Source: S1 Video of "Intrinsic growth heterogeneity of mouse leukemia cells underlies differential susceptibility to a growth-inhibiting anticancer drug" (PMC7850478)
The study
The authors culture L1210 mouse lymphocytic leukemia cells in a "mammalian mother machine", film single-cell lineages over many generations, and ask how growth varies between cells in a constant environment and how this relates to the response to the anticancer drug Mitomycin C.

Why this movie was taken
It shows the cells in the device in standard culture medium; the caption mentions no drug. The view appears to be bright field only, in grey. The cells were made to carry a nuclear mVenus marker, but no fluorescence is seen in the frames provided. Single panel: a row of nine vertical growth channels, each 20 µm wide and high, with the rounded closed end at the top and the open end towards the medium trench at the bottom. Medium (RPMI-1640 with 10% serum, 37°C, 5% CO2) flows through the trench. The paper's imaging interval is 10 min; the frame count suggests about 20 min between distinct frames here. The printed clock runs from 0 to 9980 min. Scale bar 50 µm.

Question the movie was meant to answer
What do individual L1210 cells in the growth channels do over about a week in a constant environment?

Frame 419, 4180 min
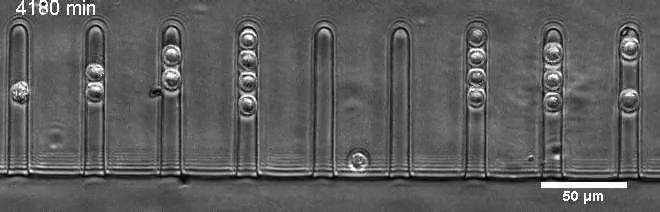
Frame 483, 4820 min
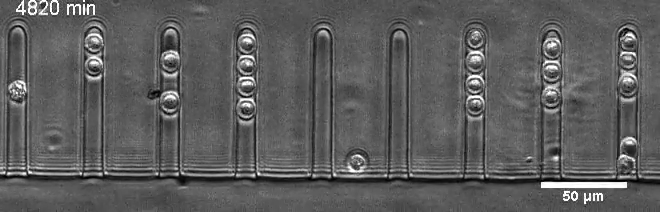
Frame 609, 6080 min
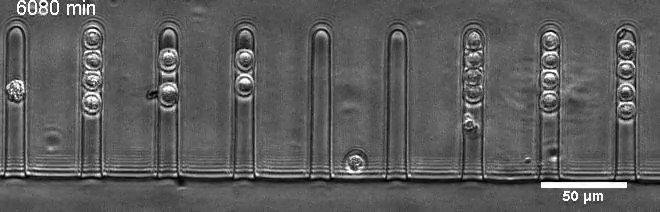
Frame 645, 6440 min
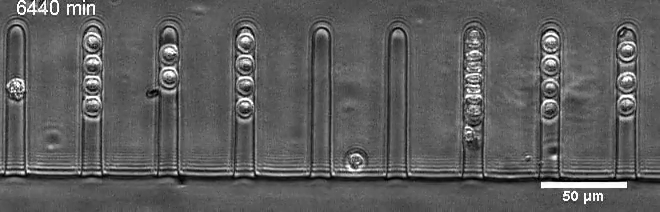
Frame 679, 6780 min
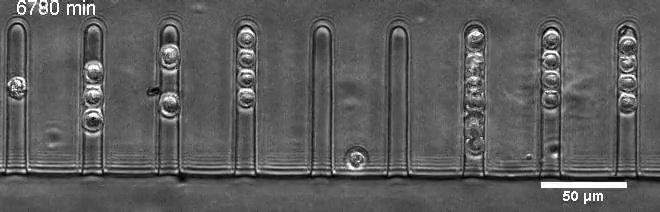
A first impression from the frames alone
Columns creep outward during interphase and snap back to the closed end around division. Seen: the second column repeatedly opens about 20 µm of empty channel behind it over hours. It then travels about 15-22 µm inward within about an hour of a division (4160-4220, 6880-6920, 8080-8140 and 9040-9100 min). At 8080-8140 min the undividing partner also moves inward. Known: overflow pushing in a mother machine can only move cells outward, so growth cannot explain the return. Inference: grip, motility or fit to the wall may change with the cell cycle. A large interphase cell could crawl or act as a loose piston. A rounded or newborn cell could release and be carried inward, for example by water permeating into the PDMS. The closed end is therefore not a fixed mother-cell position, which matters for lineage tracking here.

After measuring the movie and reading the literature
Daughter cells refill gaps at the channel end
In narrow dead-end channels, growing mouse leukemia cells creep away from the closed end and the innermost position moves back when that cell divides, but in most channels this is just one daughter filling the gap, and only one channel showed whole groups of cells moving back.

The observation is partly right. In S1 the innermost cell does drift out from the closed end and the innermost position does move back around its division. With divisions called from cell size alone, 41 of 55 in five channels moved inward, and shifted division times do not reproduce this (p = 0.003-0.009). Distance from the end rises through the cycle in the three channels tested. Channels are asynchronous, so drift or pump pulses do not explain it.

The claim that whole columns snap back fails as a general rule. If a column returns, the second cell should also end inward of the mother's old place. It did so in 6 of 11 divisions in channel 2, and in 0 of 44 in channels 3, 4, 8 and 9. There, one daughter simply fills the gap left behind the mother, as montages of channel 4 show. The first reader's premise that growth can only push outward is therefore wrong once there is empty space behind the column.

What remains is channel 2. There pairs of cells travel in together, and at 8080-8140 min an undivided partner moved about 12 µm inward. Division pushing alone does not give this.

S2, before drug, does not show the column snap. In multi-cell columns the innermost division put a daughter inward in 9 of 9 clear cases, again as gap filling. Columns shifted outward after losing outer cells in 7 cases, and in channel 9 both remaining cells moved outward in 3 of 3 divisions (read by eye in chosen windows). So loose cells can drift either way in different channels, which speaks for a local passive bias and against homing to the closed end. Wall shape, flow, tilt and crawling are all untested. Empty-channel tapers are small, S2 sizing failed, and debris tracks are few and noisy.

The paper says growth and division push cells out. Figs 1-3 and S1-S3, all opened, plot no positions, although Fig 1C and S3 Fig A show gaps behind columns. The nearest paper opened is MDCK mitotic escape from pillars with return of both daughters; it differs in cell type, geometry and timing. The practical point stands: the innermost cell is not held at the closed end, and lineages need tracking. The biology is mostly ordinary crowding and division geometry, with one channel unexplained.

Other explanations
1. Size-dependent fit to a tapered channel, about 35% as the cause of the outward creep. For: position follows size in 3/3 channels tested; empty S1 channels 5 and 6 widen outward (16.8 to 18.1 and 17.4 to 18.0 px). Against: small optical tapers, none measured in channel 2 itself with a usable result; one S2 channel has the opposite taper (25.6 to 26.6 px inward), yet S2 columns also move outward at large size (channel 8, 2848-2908 min). In S2 ring sizing failed and gave no usable size-position relation.
2. Water permeation carrying loose cells inward, about 20% for channel 2. Against: not seen in the other 44 divisions or in S2; S2 debris drifts outward in 2/2 tracks, one noisy. A dead cell in S1 channel 1 moved about 10 px inward over days, in steps: weak support.
3. Tilt differing between set-ups, about 15%: same evidence, not separable.
4. Crawling, about 15%: outward escapes in S1 channel 3; no polarity seen, no inhibitor.
5. Drift, focus or pump artefact, under 3%.
These overlap and are not exclusive.

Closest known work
PMC4696517 (passages opened): mitotic MDCK cells are pushed out of narrow micropillar gaps and both daughters return. Same: a large cell leaves confinement, daughters go back. Differs: adherent epithelium, vertical escape at mitosis; here non-adherent cells in axial dead-end channels, slow creep before division, and in 44/44 divisions outside channel 2 the outer daughter does not return.
PMC5478097 (passages opened): fission-yeast mother machine, cells followed at the channel ends; no returns in the passages read.
PMC11495937 (abstract only): confined cells reverse upstream under fluid force.
PMC5938360 (opening only): bacteria in dead-end channels.
What is left as new: only the count of cycle-linked innermost position in a mammalian mother machine, and the channel 2 column return (6/11, one channel). No report of either was found in ten searches (limited to titles and abstracts).

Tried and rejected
Rejected on checking: my own first reading that S2 newborns generally move to the mouth and large cells inward. S2 innermost divisions in multi-cell columns go inward (9/9 clear), and increment skew was mixed (channel 3 -1.88, channel 4 -0.06, channel 8 -0.72; channel 9 trace drops out). Also rejected: a column snap as a general rule (0/44 outside channel 2); drift and pressure artefacts. Failed measurements, not used: S2 ring sizing, first S2 edge detector, mis-centred wall widths. S1 channel 7 was not scored (crowded, dead cells). The mitomycin comparison is confounded by death. Missing tests that cannot be run here: beads, actin or myosin inhibitors, tilt reversal, water-saturated PDMS.

